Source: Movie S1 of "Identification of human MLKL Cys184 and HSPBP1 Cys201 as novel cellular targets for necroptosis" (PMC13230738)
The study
The authors screen natural compounds in cell models of necroptosis, a caspase-independent form of regulated cell death, and look for the proteins that one of them, parthenolide, binds. Their main human model is the colon cancer line HT-29 treated with TSZ: TNFα (20 ng/mL), SM164 (10 nM) and the caspase inhibitor z-VAD-FMK (20 µM).

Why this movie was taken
It records the TSZ model by itself, without parthenolide, for comparison with a companion movie of parthenolide-treated cells. It is a single greyscale panel of living HT-29 cells from a live-cell super-resolution panoramic microscope (MH-HoliView) at 37 °C and 5% CO2. No fluorescent marker or dye is mentioned, and the paper does not say what the brighter and darker structures are. Timing starts when TNF is added; one frame every 5 min, 85 frames, with the printed clock (read as hours:minutes) running from 00:00 to 07:00. Scale bar 10 µm.

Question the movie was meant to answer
What happens to the shape and integrity of HT-29 cells over the hours after TSZ is added, and when?

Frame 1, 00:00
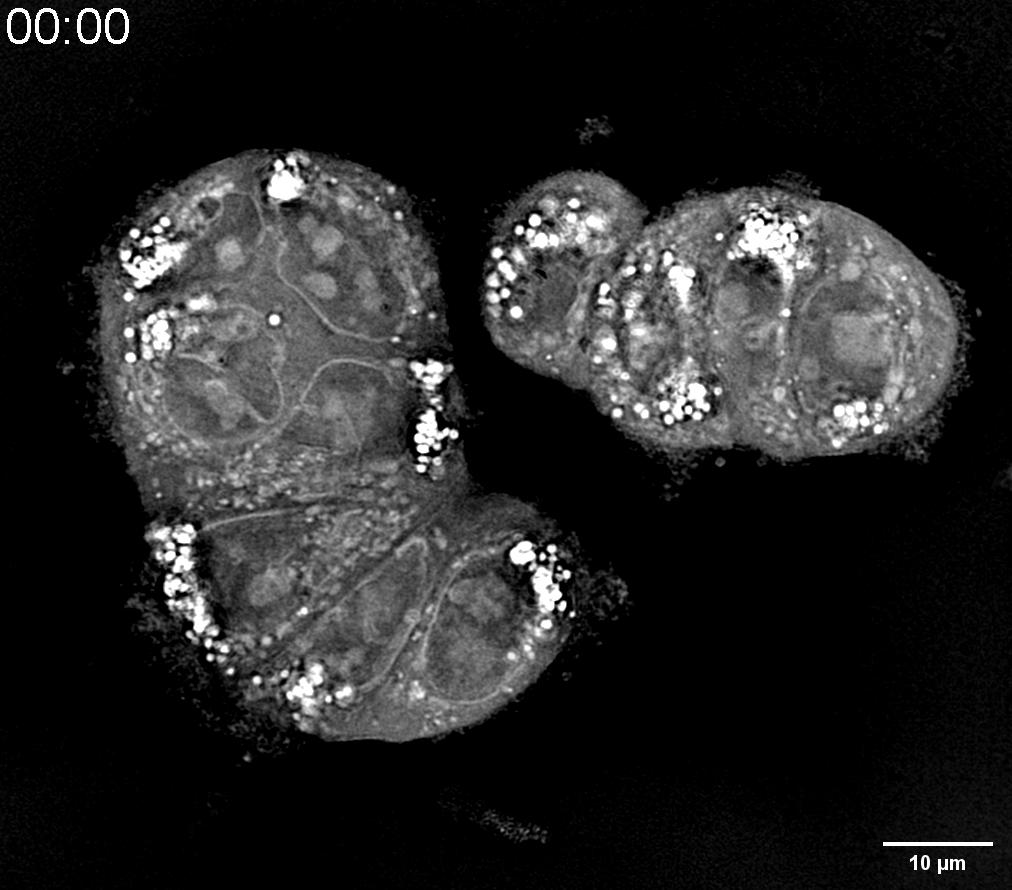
These HT-29 colon cancer cells grow as epithelial islands, two of which are seen here, their members pressed together with smooth outer margins. TNFα binding to TNFR1 normally sets up a survival complex in which cIAP1/2 ubiquitinate RIPK1 and sustain NF-κB signalling. SM164 removes the cIAPs, freeing RIPK1 to form death complexes, and z-VAD blocks caspase-8, which would otherwise drive apoptosis and cleave RIPK1 and RIPK3. From other work, RIPK3 then phosphorylates MLKL, which oligomerises and permeabilises the plasma membrane. The movie asks when that breach comes and how the cells change shape around it.

At time zero the cells look intact, as expected, since signalling has only just been triggered. Thin, continuous nuclear envelopes, some deeply folded, enclose nuclei with prominent dense bodies, probably nucleoli, fitting cells active in ribosome production. The cytoplasm is packed with small granular and short rod-like organelles, probably including mitochondria. Tight clusters of highly contrasting spheres, often near the colony edge, are probably lipid droplets; without a dye, and with contrast probably set by refractive index, that remains a guess. No cell shows ballooning or a collapsed, emptied cytoplasm, so this is the baseline for judging later swelling or rupture.

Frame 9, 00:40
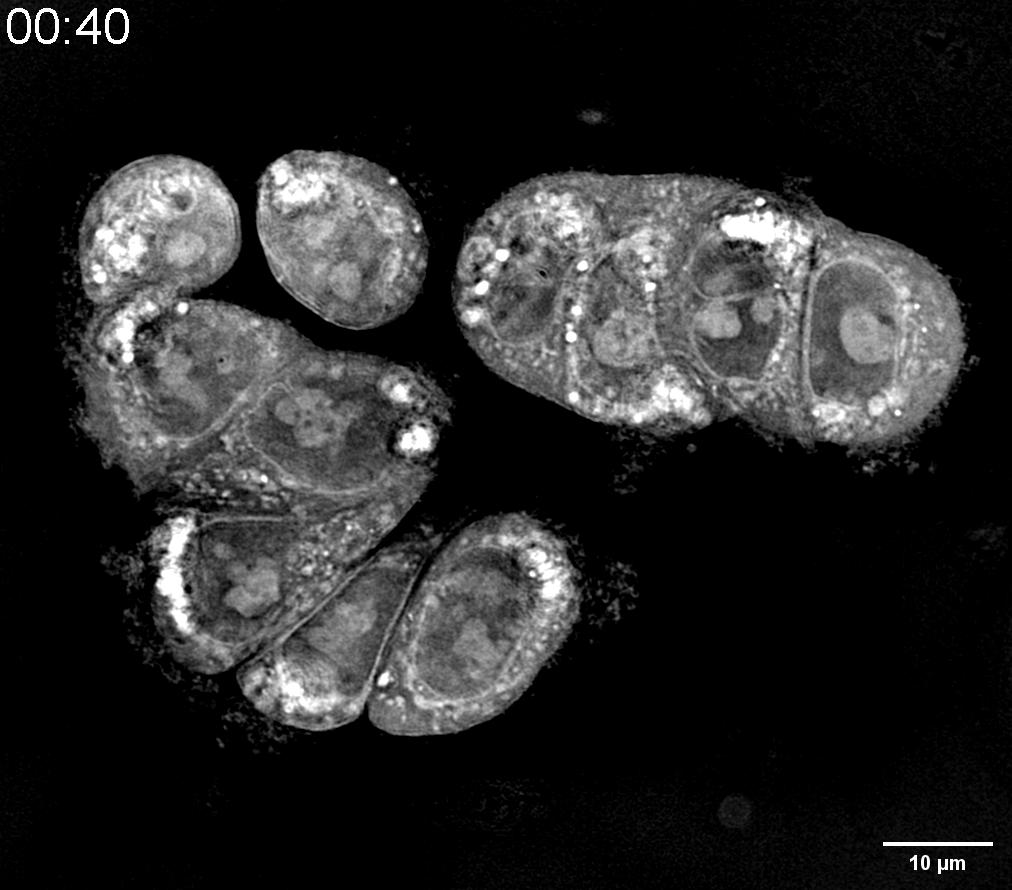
The larger HT-29 island is coming apart: its cells are losing cell–cell contact and rounding up, but they are not yet rupturing. Its junctions hold until 00:20. By 00:25 slits open between the upper cells, and by 00:35 one has pulled free as a smooth ovoid while a second has rounded up but stays attached to the neighbour below. Clefts then deepen between the lower cells by 00:40. Such abrupt separation probably reflects cortical actomyosin tension overcoming weakened adhesions.

The separating cells keep sharp margins, packed cytoplasm and visible nucleoli, so their membranes are probably still holding and mitotic rounding is unlikely. Their brighter interiors could mean denser cytoplasm or a shift in height through the focal plane, but give no sign of dilution by water entry.

The smaller island instead stays joined, its end cell pressing closer to its neighbour. In other HT-29 work with a similar cocktail, MLKL phosphorylation rises only between 1.5 and 3 h (PMC7305196), so this is probably an earlier response to TNF or SM164. Handling or imaging stress alone is less likely, because in the companion movie a parthenolide-treated island given TSZ stays joined for six hours; without a vehicle control it is not excluded.

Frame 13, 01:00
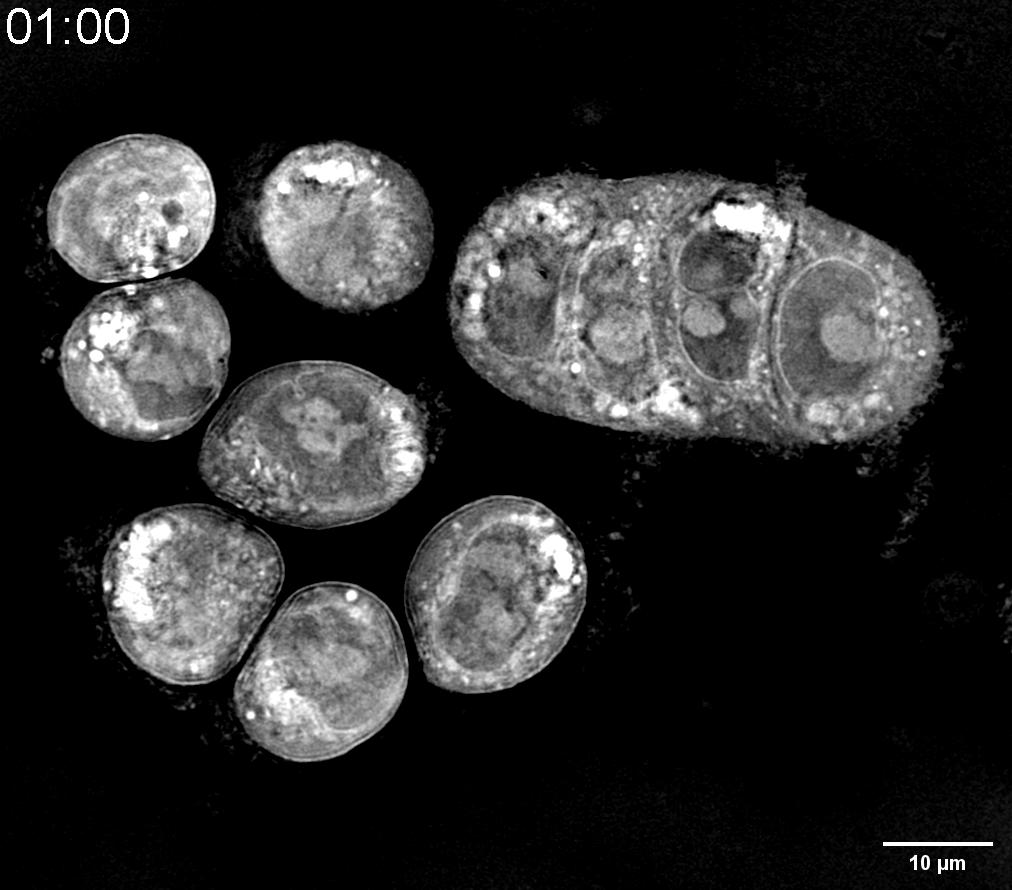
The larger island has now dissociated completely, so its seven HT-29 cells have become separate rounded bodies, a few still touching neighbours. They part first and round afterwards: by 00:50 clefts run between all the lower cells, yet the middle and lower-left cells keep tapered ends where they had been joined, and those ends retract by 01:00. This order fits cortical tension pulling each cell round once its junctions give way. The cells stay near their old places, so some hold on the substrate probably remains.

This still does not look like lysis. Margins are continuous, the cytoplasm stays densely granular, and cross-sections do not enlarge consistently. Nucleoli blur in several cells, probably because rounding lifts nuclei through the focal plane; the middle cell keeps its nucleolus, though its nuclear envelope is creased.

The smaller island stays joined, and its lower notch smooths into a more compact outline. Both islands share the same medium, so the split probably reflects differences in adhesion or in signalling response, which this movie cannot distinguish.

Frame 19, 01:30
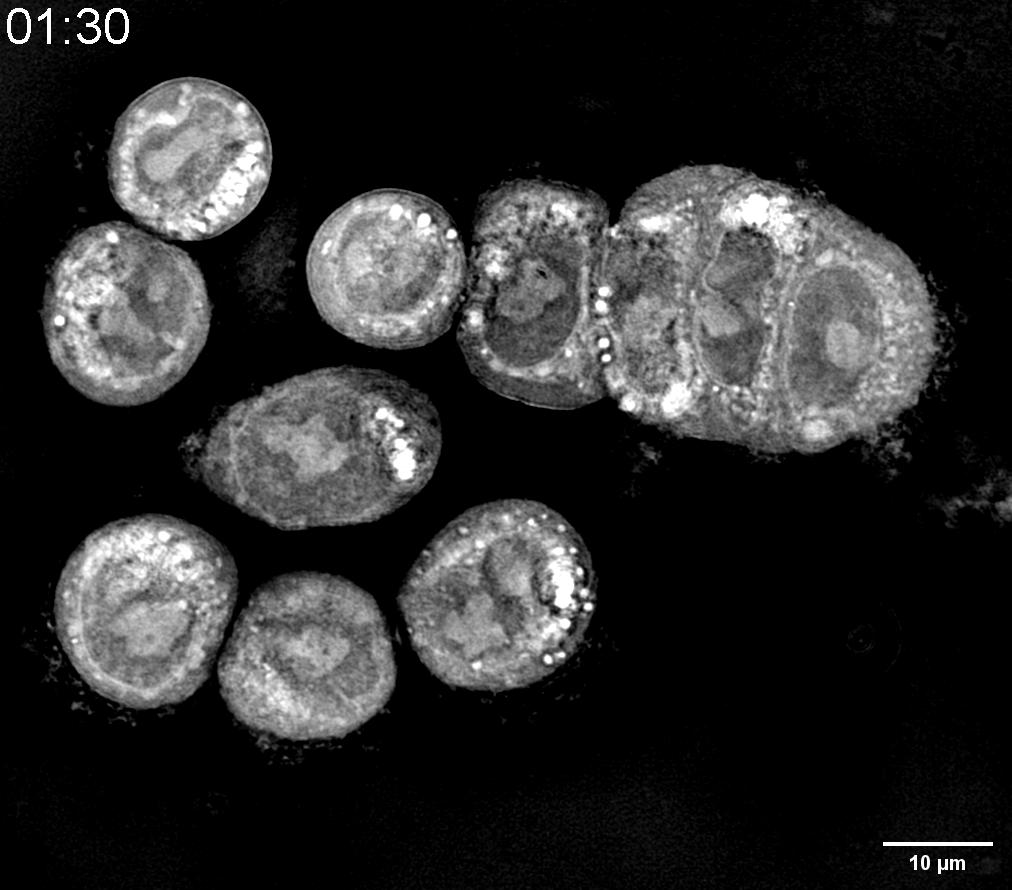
The smaller island is now starting to come apart too, roughly an hour after the larger one, so its cells seem delayed rather than resistant. Its end cell holds its junction until 01:20. A notch then opens at the upper margin by 01:25, and by 01:30 clefts pinch in from both sides, leaving a straight contact lined with probable lipid droplets. The other three cells remain fused in outline.

Two upper rounded cells shift position, one coming to lie against that end cell, so their hold on the substrate is probably weaker than I suggested. The middle cell, by contrast, draws out a tapered end again, probably a remaining anchor or active cytoskeletal pulling. Droplet clusters spread out in some cells, though cell rotation could produce this.

Nucleoli sharpen again in several cells, supporting a focal cause for the earlier blur. Margins stay continuous, the cytoplasm dense and cell profiles unenlarged, so there is still no sign of necroptotic swelling or rupture.

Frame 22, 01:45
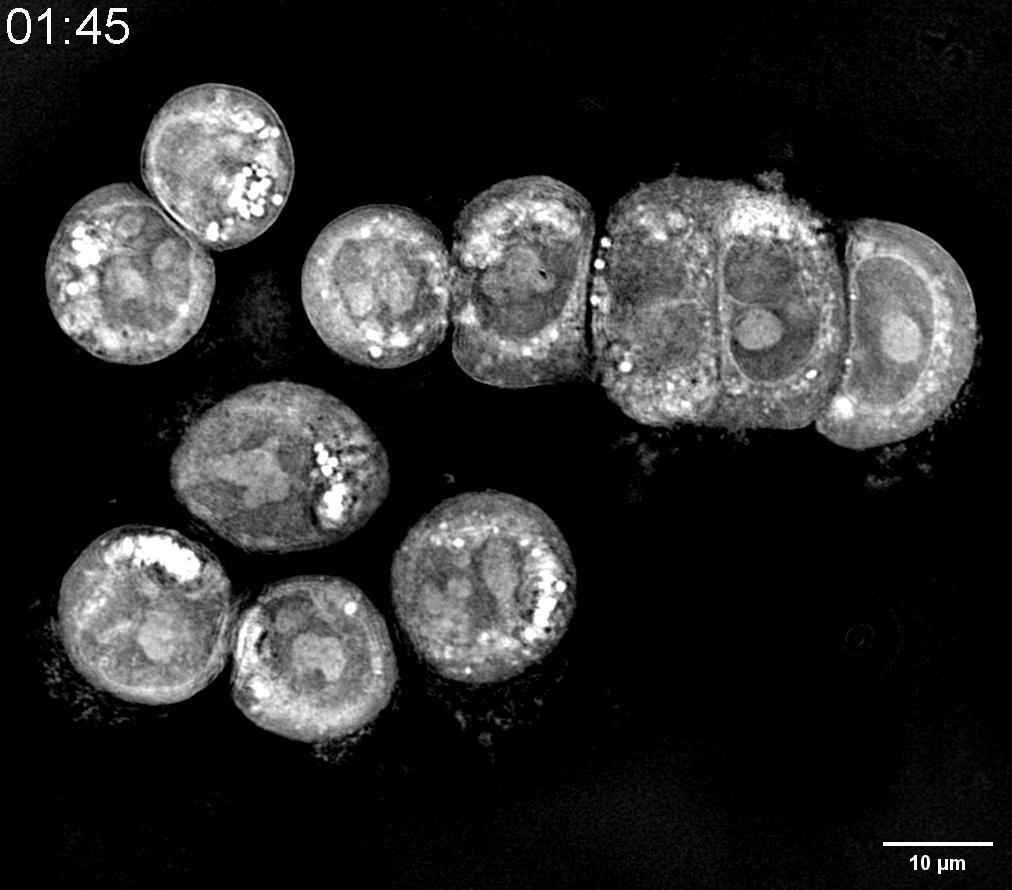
The smaller island is now splitting at a second junction, so loss of adhesion has spread to both of its ends while the two central cells stay joined. The far end cell still shares a smooth outline with its neighbour at 01:35; a notch opens by 01:40 and a narrow cleft runs along most of the contact by 01:45. The first end cell's cleft also lengthens into a clean slit. Both end cells keep flattened faces where they were joined, repeating the larger island's order of parting before rounding. The nucleus of one central cell becomes rounder and less folded, perhaps as tension across the island relaxes, although a focal shift could contribute.

The first end cell pushes out a smooth lower lobe that is largely reabsorbed by 01:45, probably cortical contraction with an intact membrane rather than swelling. The middle cell retracts its tapered end, favouring a temporary anchor. Cell profiles do not enlarge and cytoplasm stays dense, so lysis is still not visible.

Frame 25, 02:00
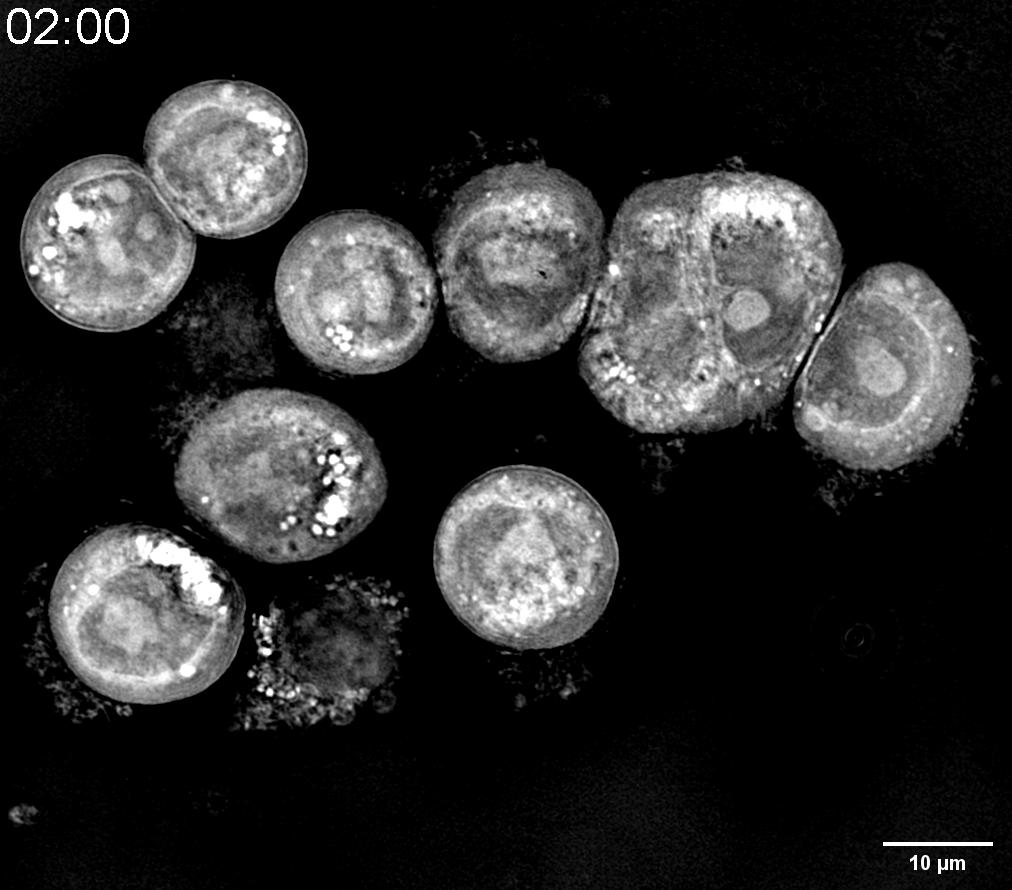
The first HT-29 cell has now lost its integrity, about two hours after TSZ. This rounded cell in the dissociated island still has a sharp margin, dense cytoplasm and a nucleolus at 01:55. By 02:00 only a faint, ragged ghost remains, so the collapse took less than five minutes. Loss of contrast throughout the cell body, including the nucleolus, probably means soluble contents escaped through a ruptured membrane. Granular organelles, probable lipid droplets and a few small vesicles stay behind; droplets on their former side argue against simple detachment. No swelling is obvious beforehand, though a brief phase could fall between frames. Lysis under caspase blockade fits MLKL-driven necroptosis, but one unlabelled cell cannot prove it.

The other cells keep intact margins, so timing varies from cell to cell. The smaller island's first end cell rounds up, and its far end cell pivots along its flattened face; the two central cells stay joined. The ruptured cell's neighbour shifts away, probably because its anchorage is weak.

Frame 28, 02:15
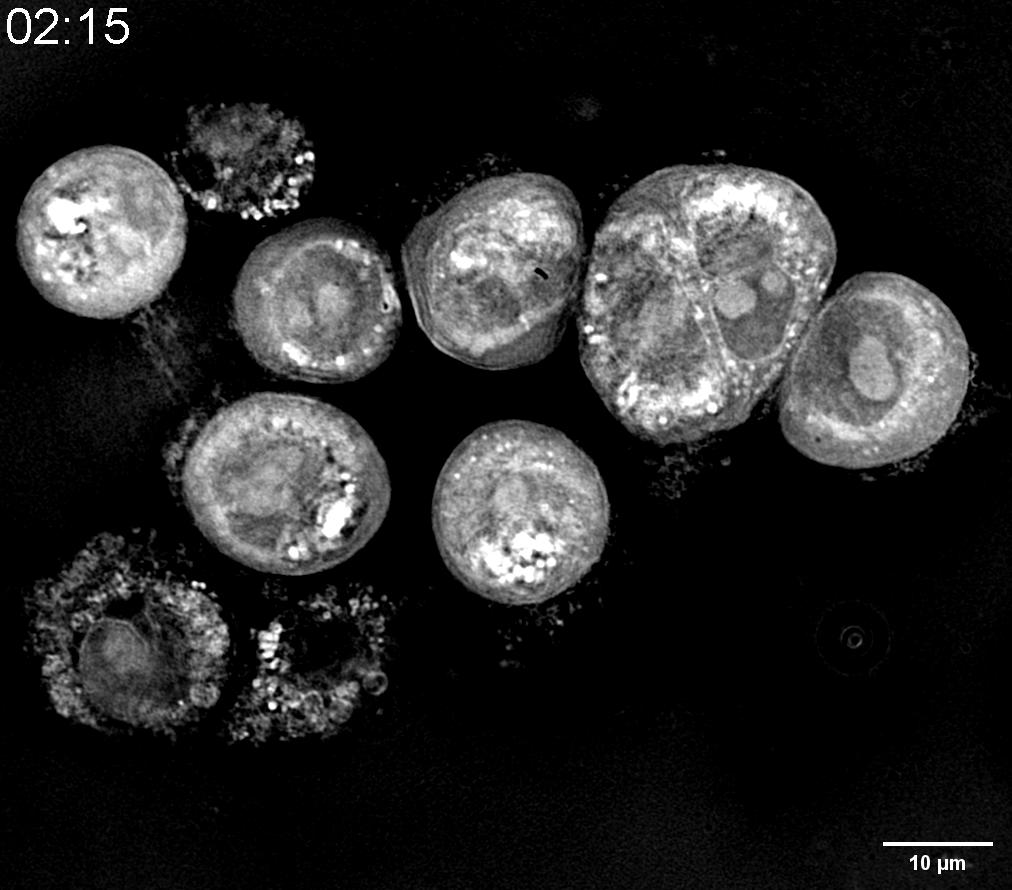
Lysis is now spreading through the dissociated larger island, with two more HT-29 cells ruptured. The upper cell touching its neighbour is intact at 02:05 and a shrunken, granular ghost at 02:10; the lower-left cell stays sharp-edged and dense until 02:10, then empties by 02:15. Both repeat the abrupt loss seen in the first cell, supporting membrane rupture and release of soluble contents. The upper cell's profile hardly changes beforehand and the lower-left cell's widens only about 8% by 02:10, so neither clearly balloons, though brief swelling could fall between frames. Nuclear outlines briefly outlast the cell margin in both, so the plasma membrane probably fails before the nuclear envelope. The upper cell's nucleoli then fade by 02:15, and the first ghost's hazy centre, still present at 02:05, is dark by 02:15, perhaps as nuclear contents leak or drift out of focus.

Three of that island's seven cells are now gone, but none of the smaller island's four, paralleling its later dissociation. Its first end cell pushes out a smooth, organelle-poor bleb from 02:05 to 02:10, then similar bulges elsewhere on its margin by 02:15. This probably reflects contractile pressure displacing cytosol through weakened cortex; the cell remains intact, so blebbing here is not yet lysis.

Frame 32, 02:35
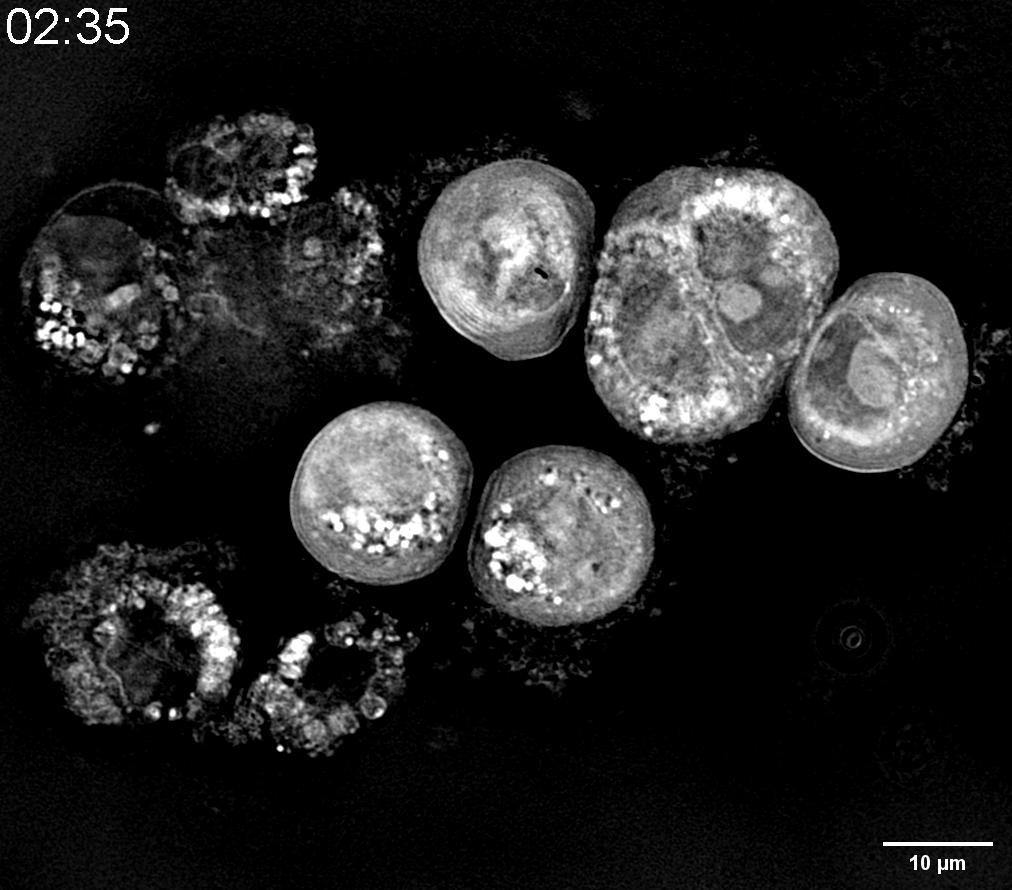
Two more HT-29 cells have lysed, leaving two of the larger island's seven intact, while all four cells of the smaller island hold. One, whose cytoplasm had paled by about a fifth between 02:00 and 02:15 without widening, collapses by 02:20, leaving a sharp probable nucleolus that fades by 02:35. The upper-left cell is still dense at 02:30 but emptied by 02:35, with a thin, nearly empty bulge spanning one side, probably plasma membrane lifted off the contents by water entry. This is the first sign of ballooning, though the five-minute gap hides whether it preceded rupture.

In the earlier lower-left ghost, nuclear contents thin gradually until mostly a creased envelope remains, supporting slower nuclear leakage after plasma membrane failure. Its remaining organelles look rounder, probably from swelling.

The smaller island's first end cell shifts its bulges around its margin; the far end cell extends one by 02:30 and retracts it by 02:35. Such reversibility favours contractile blebbing in intact cells. The larger island's two survivors come together after 02:30, probably because they are poorly anchored.

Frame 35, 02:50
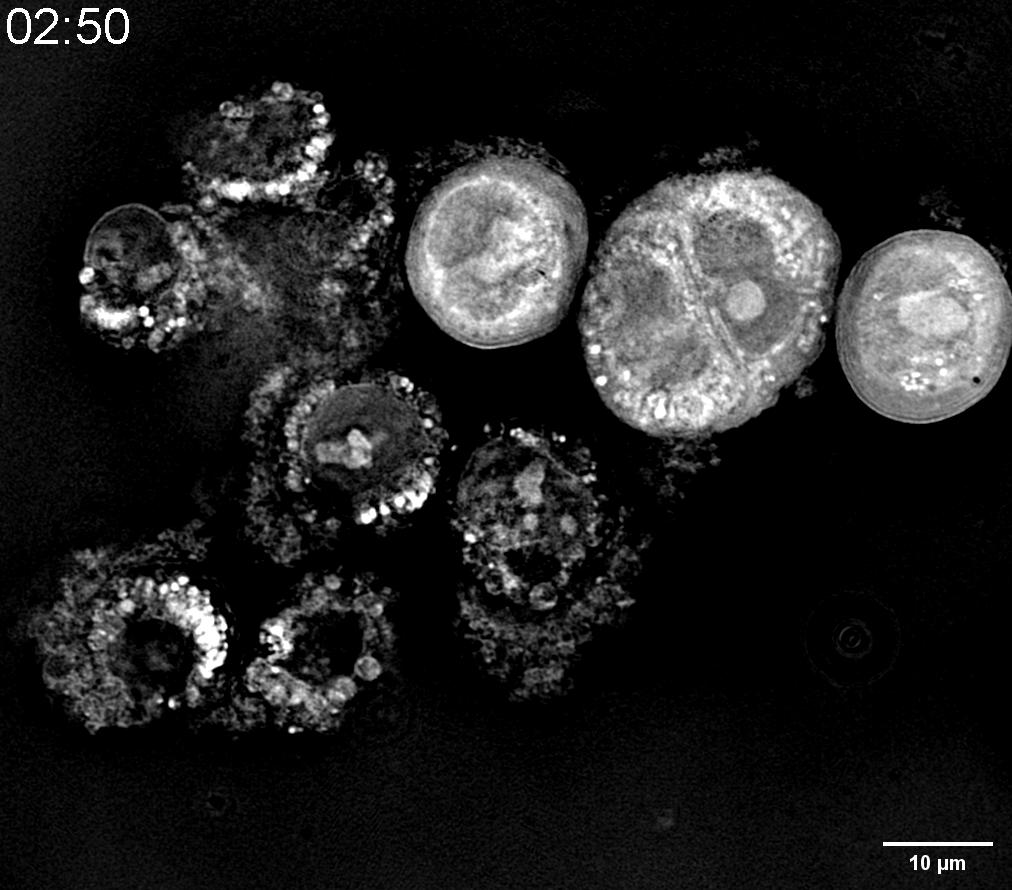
The larger HT-29 island has now lost all seven of its cells, about 50 minutes after its first lysis, while all four cells of the smaller island remain intact. One of the last two survivors is still dense at 02:40 and ruptured by 02:45. Its round nuclear envelope and nucleoli persist through 02:50, ringed by droplets and remnant organelles, again showing that the plasma membrane fails first.

The other survivor begins to pale by 02:40, and by 02:45 its profile is about 16% larger in area and paler still; it then empties by 02:50. This probably catches brief osmotic swelling before rupture, as MLKL pores would allow, though a shift through the focal plane could contribute. The earlier upper-left cell's bulge is gone by 02:40, leaving a smaller ghost, so the lifted membrane probably burst or collapsed.

In the smaller island, the first end cell smooths its bulges away and the far end cell loses its flattened face, rounding and separating from the still-joined central pair by 02:50. Recovery from blebbing supports intact membranes there.

